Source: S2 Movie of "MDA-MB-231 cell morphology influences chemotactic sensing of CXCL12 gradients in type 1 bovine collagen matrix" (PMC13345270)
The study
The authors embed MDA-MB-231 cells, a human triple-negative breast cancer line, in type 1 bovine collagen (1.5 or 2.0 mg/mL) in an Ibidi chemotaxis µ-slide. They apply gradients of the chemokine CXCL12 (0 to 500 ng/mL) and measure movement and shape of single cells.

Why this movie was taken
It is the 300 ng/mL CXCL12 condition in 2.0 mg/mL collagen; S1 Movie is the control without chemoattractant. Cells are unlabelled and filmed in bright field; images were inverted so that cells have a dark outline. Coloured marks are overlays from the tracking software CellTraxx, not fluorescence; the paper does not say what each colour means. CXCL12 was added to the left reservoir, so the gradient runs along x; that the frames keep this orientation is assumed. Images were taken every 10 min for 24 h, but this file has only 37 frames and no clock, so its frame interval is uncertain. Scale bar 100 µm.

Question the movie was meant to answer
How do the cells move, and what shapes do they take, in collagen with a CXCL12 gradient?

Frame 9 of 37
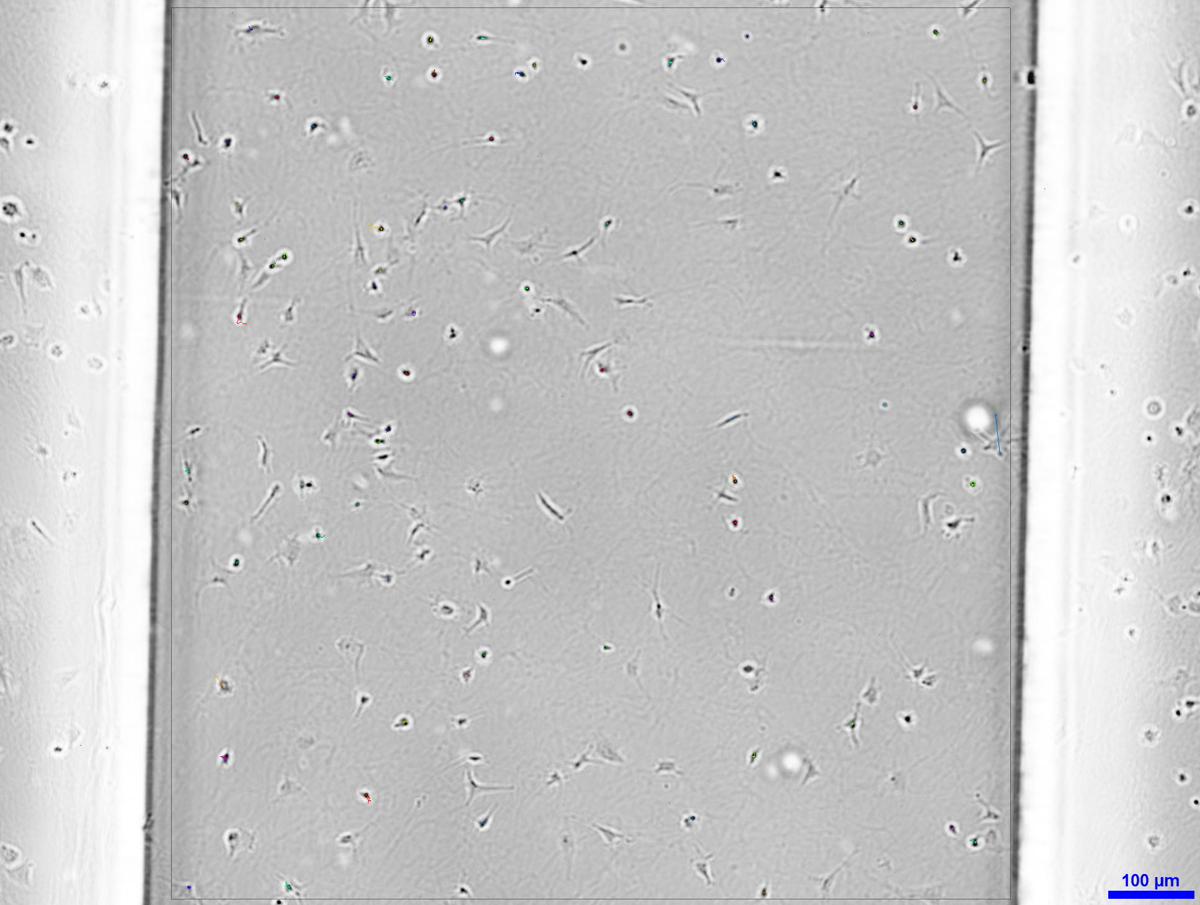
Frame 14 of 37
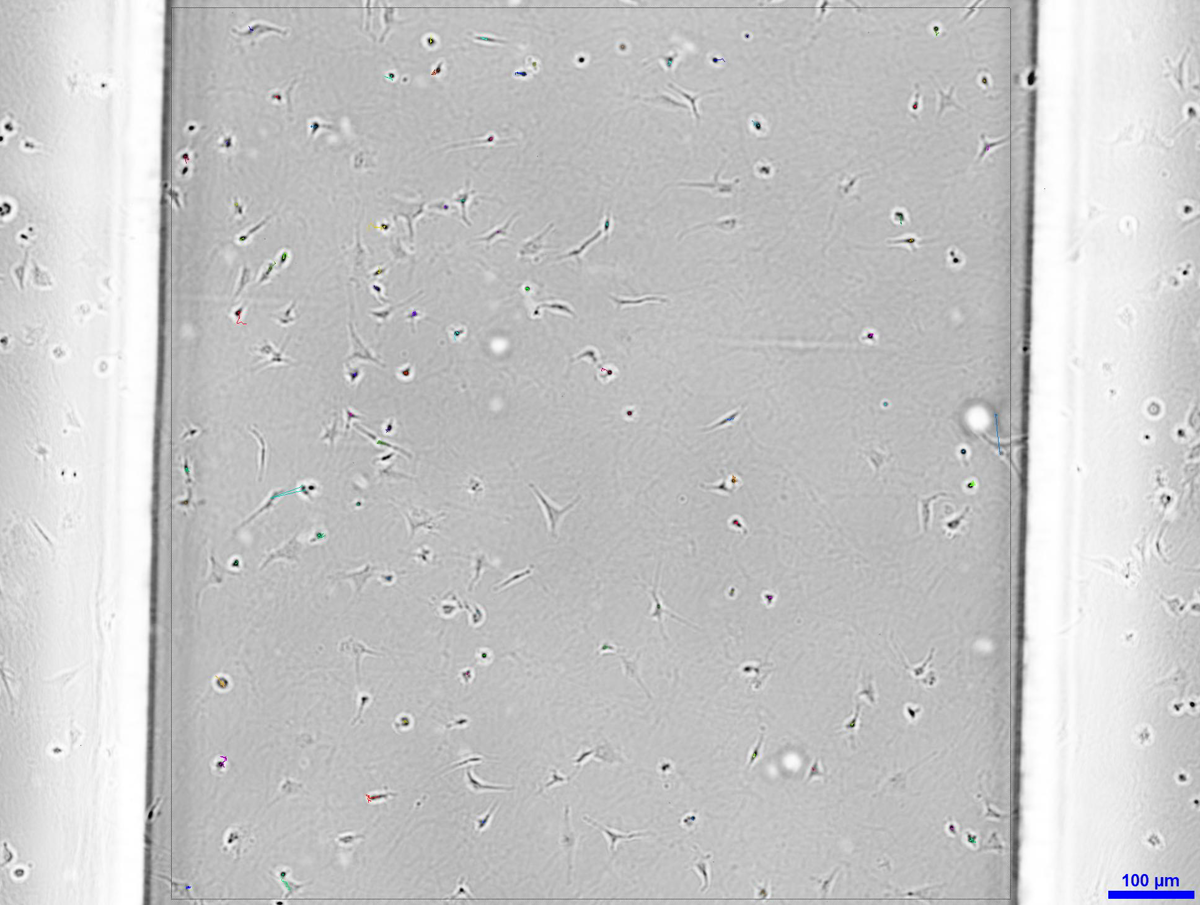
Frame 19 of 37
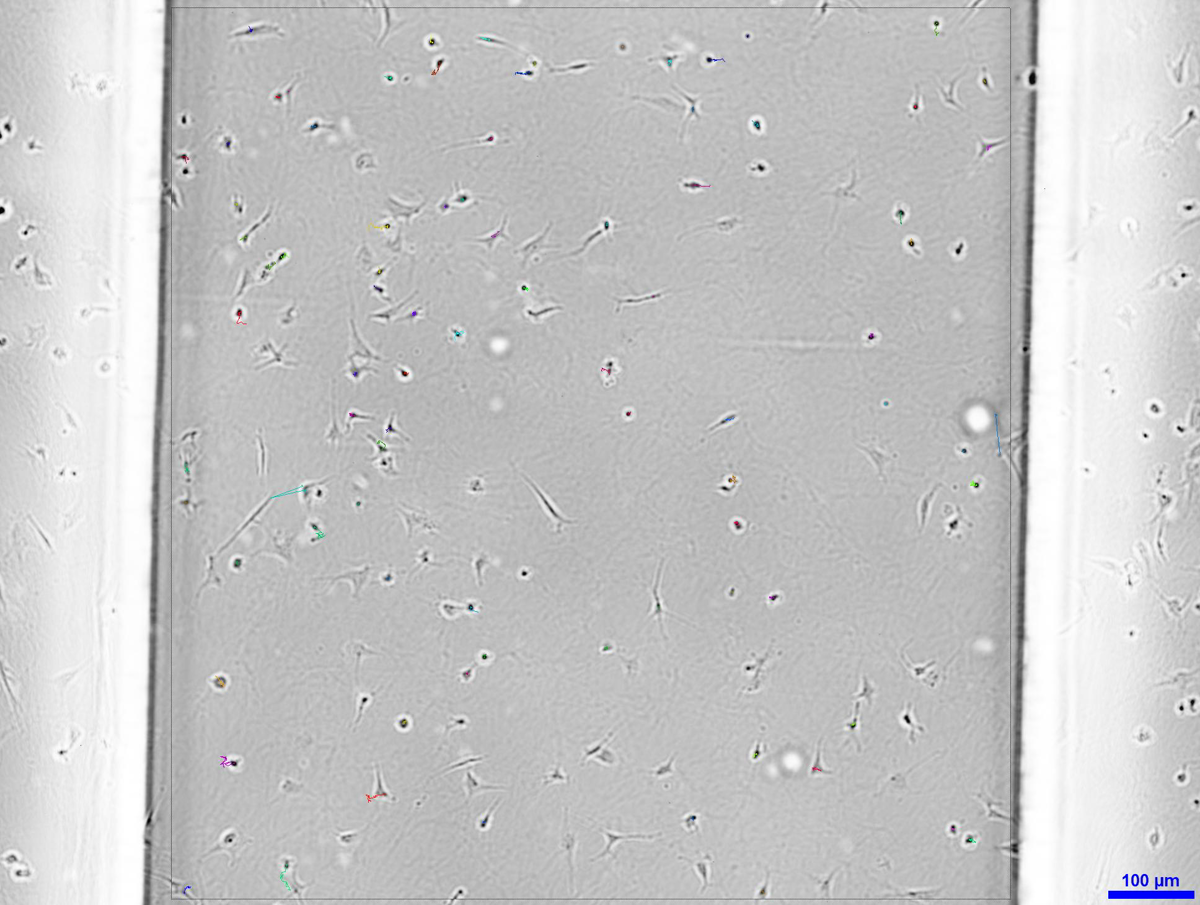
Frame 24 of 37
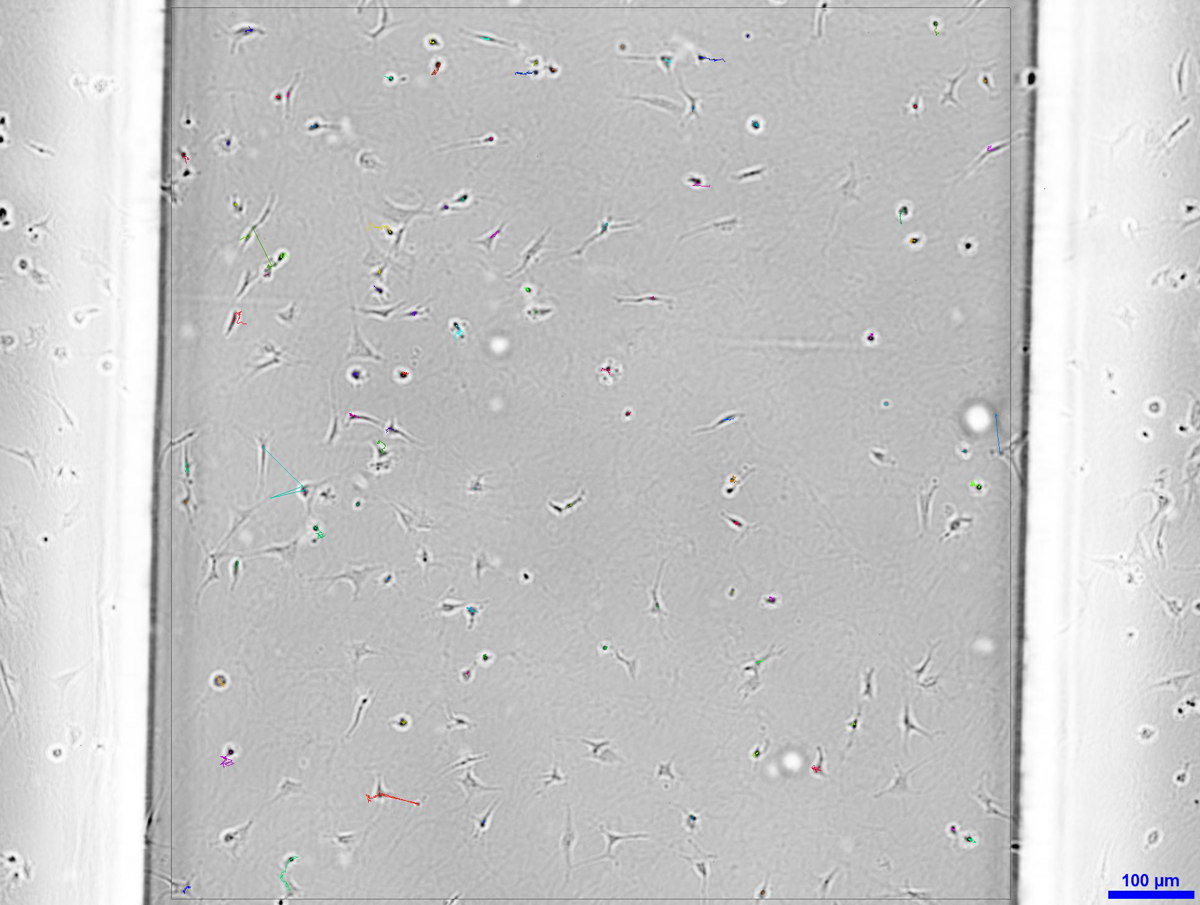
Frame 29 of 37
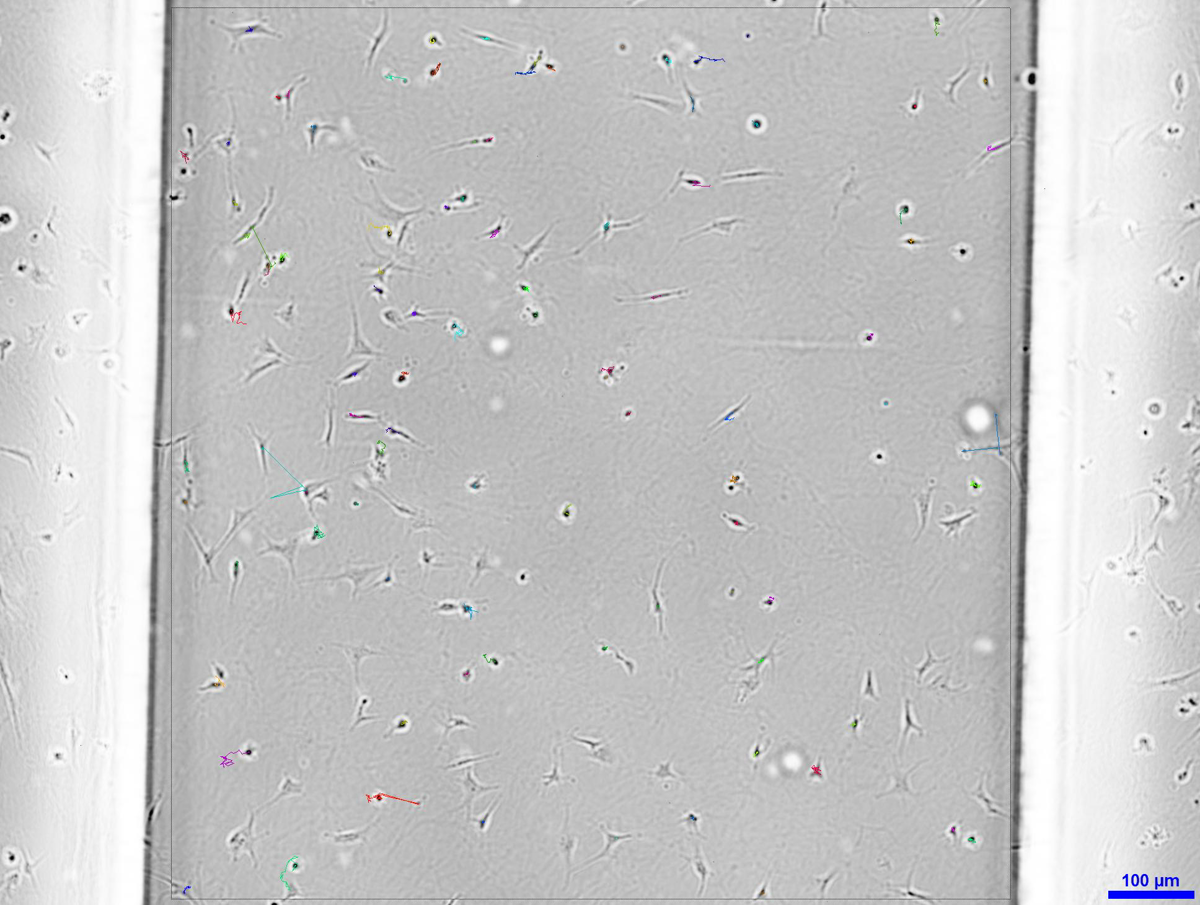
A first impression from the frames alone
Unusually long smooth-sphere stage before division. Seen: the cell is a smooth, arm-free sphere for about twelve frames before it divides. If a frame is 40 min (inferred from 24 h and 37 frames) this is about 8 h. Known: mitosis usually lasts around an hour or so in many cultured cells. Inference: either 3D confinement delays spindle assembly or anaphase, or the cell let go of the matrix long before entering mitosis. The second would make early detachment a G2 or stress state rather than mitotic rounding itself.

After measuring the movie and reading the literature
A two-hour, not eight-hour, rounding before division
One cancer cell in the collagen gel stays round for 12 movie frames and then divides; the tracking overlay implies about 10 minutes per frame rather than 40, so this one rounding most likely lasted about two hours, not eight.

What could not be tested comes first: there is no clock in the file, no chromosome label and no division in the control, so the cause and the moment of mitotic entry are open.

What is seen, in one cell: it spreads, pulls in its arms between frames 8 and 9, stays irregular to 13, is a smooth sphere in 12 of 12 frames from 14 to 25, cleaves at 26-27 and gives two daughters with arms by 29-30. The field is steady. A looser threshold would give 14 frames, and the segmented outline is not perfectly circular, but the first reader's frame count is right.

What fails is the time. The first reader spread 24 h over 37 frames. The overlay argues otherwise. The two tracks I followed gain one segment per frame, and 6 of 6 late tracks checked by eye start between frames 11 and 34. CellTraxx draws only valid tracks, which here need at least 36 images. In a 37-image series none could start after frame 2. The one that starts at frame 34 must run to about image 69; at 40 min this is 45 h, and the experiment lasted 24 h. So each frame is at most about 21 min, and 10 min by the stated settings. This is inference, and it assumes Table 2 was used for this video. Speed agrees but is weaker: 0.19 um/min at 10 min against 0.05 at 40, with 0.14-0.28 reported; mine is below their value for spread cells, and theirs depends on the same setting.

The sphere therefore lasted about 110-130 min, or nearly 3 h counted from the first contraction. The first figure is longer than the 60 min reported for HeLa from envelope breakdown to anaphase, a different cell and measure. A mild delay is not excluded. Confinement in collagen is a possible cause, since blocked elongation can hold cells in metaphase, but here the daughters separated promptly. An hours-long G2 or stress state is not needed.

The count is one completed division. A second main-movie cell rounds at 31-32 and is undivided at the end, another is round for 8 frames and does not divide, and the detector found none in the control, where its sensitivity is unknown. The nearest paper opened already describes round-mode division of this line in collagen. The source passages read do not discuss division; Figs 3, 4, 6 and 7 were not opened because the call budget was spent. I rate this as ordinary mitotic rounding with a misread clock.

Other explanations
(1) 40 min frames, 8 h sphere: for, 24 h / 36 intervals = 40 min; against, 6 of 6 checked late tracks, and speeds. About 5%. (2) Mild mitotic delay from confinement: untested, no chromosomes. For: PMC7887597 states that mitosis stops at metaphase when elongation is blocked, and 2 h is longer than the 60 min median of HeLa controls (other cell line, other definition, 2D). Against: both daughters separated and spread at once. HT1080 elongated 3D mitoses were shorter than 2D ones, but this cell divided in round mode, so that bears on it only indirectly. About 15%. (3) Rounding before mitosis: the cell contracted at frame 9, five frames before the smooth sphere, so a short early phase (under about 1 h) is possible, about 15%; an hours-long G2 or stress state, about 2%. It is untested. (4) Dying cell or focus artefact: against, two re-spreading daughters and a steady field; about 1%. (5) Light or gradient stress: untestable.

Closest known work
Nearest: PMC4872764 (opened in passages), MDA-MB-231 and HT1080 dividing in type I collagen in round or elongated mode; more than 25% of MDA-MB-231 divide elongated, so many divide round. Same: line, matrix, round-mode division. Differs: chromosome label, many cells. Left as new: nothing established; only a single 2 h rounding time at 2.0 mg/mL with CXCL12. PMC7887597 (opened in passages): same line in collagen, forces and stages of mitosis, partly synchronised. PMC5650293 (opened in passages): HeLa control, median 60 min in mitosis. PMC10752880 (opened in passages): CellTraxx rule for drawing tracks. PMC8068389, PMC12121739, PMC8137698 (queried): no usable duration. No minute value for rounding of MDA-MB-231 in collagen was found.

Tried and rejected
First sphere template off-centre, scored the known sphere only about 0.7 and gave many control matches; replaced. First split detector missed the known division, so its empty result is discarded; the second recovers it, with 0 in control. Control template hits at (496,120) and (575,110) are pale irregular cells. The main-movie match at (756,124), frames 30-37, is a small dark round cell that does not divide: a round shape lasting 8 frames can occur without a division. Threshold-based first-colour times are ambiguous for faint dots, so six were checked by eye.

